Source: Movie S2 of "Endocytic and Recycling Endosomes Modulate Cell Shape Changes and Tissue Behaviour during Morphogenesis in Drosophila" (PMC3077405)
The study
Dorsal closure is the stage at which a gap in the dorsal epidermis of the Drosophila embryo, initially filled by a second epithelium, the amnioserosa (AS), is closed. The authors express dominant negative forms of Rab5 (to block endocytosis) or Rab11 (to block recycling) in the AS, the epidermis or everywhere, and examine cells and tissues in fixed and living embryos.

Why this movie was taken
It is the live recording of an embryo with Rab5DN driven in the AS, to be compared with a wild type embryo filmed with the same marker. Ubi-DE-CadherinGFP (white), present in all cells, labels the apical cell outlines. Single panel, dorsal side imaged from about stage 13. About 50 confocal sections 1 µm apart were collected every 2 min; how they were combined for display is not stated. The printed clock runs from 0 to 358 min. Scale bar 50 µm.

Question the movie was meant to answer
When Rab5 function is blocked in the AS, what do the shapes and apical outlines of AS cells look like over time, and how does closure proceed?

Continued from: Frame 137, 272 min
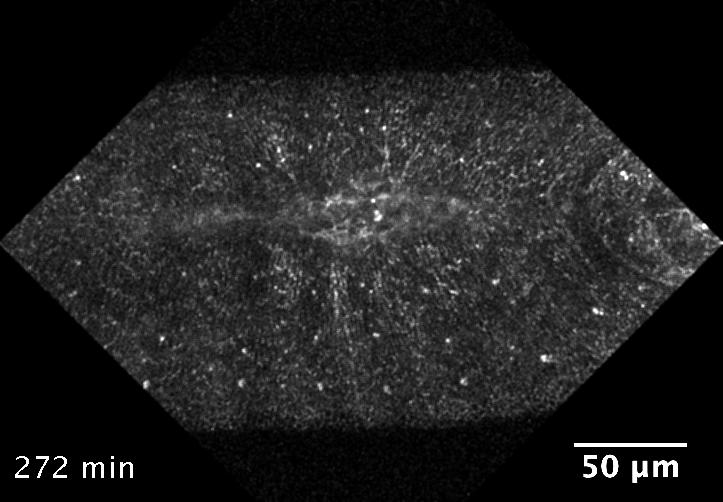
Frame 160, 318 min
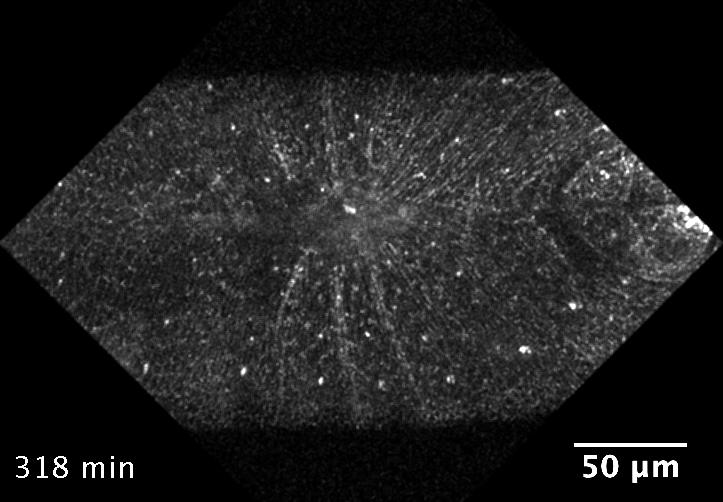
The last visible opening collapses to a focus, and the epidermis is drawn radially toward it. The roughly 40 µm patch of AS outlines becomes indistinct by about 288 min, leaving a hazy DE-cadherin centre. The AS is probably internalised and covered, but fusion of the epidermal edges cannot be resolved. The puncta move some 12 µm, mostly by 280 min, then stay near this focus, supporting their origin in the last AS cells or a canthus.

After 288 min the epidermis changes more slowly: rows on one flank sharpen into lines curving toward the focus, and cells obliquely across from them stay elongated toward it over many tens of µm. This suggests a gathered, puckered closure under lasting tension, perhaps because AS removal was uneven. The wild-type embryo filmed with the same marker instead closes along a straight, DE-cadherin-rich midline without such radiating rows. A second embryo with Rab5DN in the AS also gathers its epidermal rows, though into several bundles along a short band. The pucker is therefore probably linked to Rab5DN, on very few embryos.

The deep band along the earlier seam fades, consistent with further sinking. At one end, rounded lobes and folds sharpen, probably a separate late movement.

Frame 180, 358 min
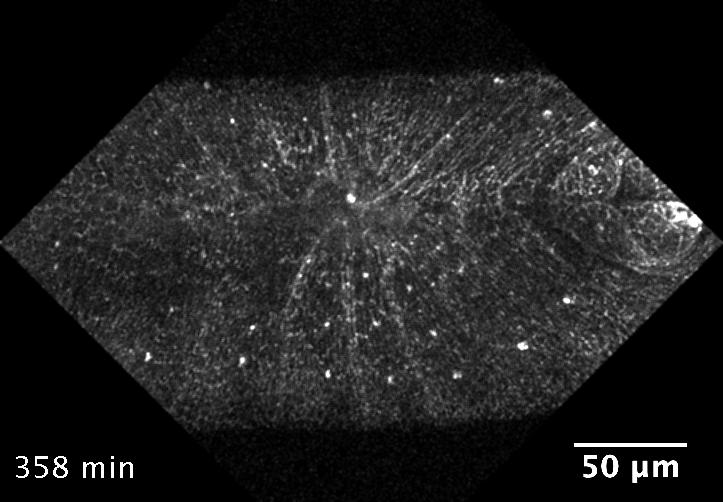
The epidermis remains gathered around the closure focus instead of relaxing into a straight seam. Its rows still radiate from that point after 40 min, and on one flank a DE-cadherin line curves continuously into it by 358 min. The pucker therefore looks like a lasting arrangement, held by residual tension or by cells that have settled into these shapes; outlines cannot separate the two. The focus shifts about 5 µm, but much of the surrounding epidermis shifts similarly, so this is mostly drift.

The central haze and the band under the old seam weaken, consistent with the AS sinking or degenerating, while one bright punctum persists at the focus.

At one end, the lobes gain clearer cell outlines and furrows, probably through continuing morphogenesis there, helped by better focus.

Overall, AS cells with Rab5DN lose apical area and straighten many contacts, and the gap apparently closes, but unevenly. In the wild-type embryo filmed with the same marker, early contacts are also wavy and then straighten, so the early folds are not specific to Rab5DN. What differs is the later geometry and pace: that embryo goes from a 33 µm wide opening to a straight seam in about 35 to 40 min, whereas here the same step takes about 100 min and ends in a pucker.

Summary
Dorsal closure combines apical contraction of the AS, leading-edge tension and zippering, known from other work; DE-cadherin junctions transmit the forces. With Rab5DN in the AS, cells first exchanged shape with wavy contacts and almost no net narrowing (0-24 min). Contacts then straightened and many cells became polygonal by 64 min; a persistently zigzagged cluster followed by 92 min. The gap narrowed from about 120 µm at 0 min to 110 at 64, 70 at 114 and 33 at 180 min. Its length fell much less, from about 250 to 220 µm by 112 min, then to about 180 µm by 180 min as the flanks met slowly behind the sharper canthus. Area loss was uneven: central cells stayed broad while cells along the edges flattened into crowded rows with thick contacts. After about 200 min the opening shortened faster, the formerly blunt end first, consistent with zippering and AS sinking. The last AS outlines blurred by about 288 min, and the epidermis remained gathered radially around that point at 358 min.

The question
AS cells start with broad, lobed outlines (0 min), become mostly smooth and polygonal (64 min), then shrink unevenly, with thick, sometimes kinked contacts near the edges (114-180 min). Mean contact straightness in the middle of the sheet (end-to-end distance over path length) rises from about 0.92 to 0.98 by 64 min; any late fall is too small to separate from wild type. The wild-type movie also shows wavy contacts early that straighten later, so Rab5DN does not abolish tautening or apical area loss here, and early folds are not its signature. Other work with Rab5DN in the AS found the reverse, with contacts ruffling as cells contract and closure arresting (PMC6291457), so the block here may be weaker. Closure does look abnormal in geometry and pace. At about 55 µm wide the opening is still 200 µm long, against 140 µm in wild type, which zips earlier from its ends. From 33 µm wide to loss of AS outlines takes about 100 min, against 35 to 40 min. A second Rab5DN embryo is similarly long at that width. With one wild-type and two Rab5DN embryos this is suggestive, and whether membrane removal fails needs a membrane marker.

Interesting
First, many contacts straightened by 64 min, when the gap had lost only about a tenth of its width. Junctional slack may be taken up before net contraction, by rising tension or by junction removal. The order is fairly clear, the mechanism is not. Laser cuts of contacts and dextran or cadherin uptake assays, alongside wild type, would separate these.

Second, epidermal rows converge on the closure focus from about 272 min and still radiate from it at 358 min, whereas wild type leaves a straight seam. Uneven AS removal with late zippering could concentrate pull there. The arrangement is clear; a link to Rab5DN is likely, since a second Rab5DN embryo also gathers its rows, though less tightly. More embryos would test the link, and laser cuts around the focus would show whether tension persists.

Third, bright puncta near one canthus from about 210 min travel inward with it, and one bright punctum remains at the focus. They may be cadherin aggregates or remnants of extruded AS cells; an AS or canthus origin is moderately likely. An AS-specific membrane label with endosome and apoptosis markers would identify them.

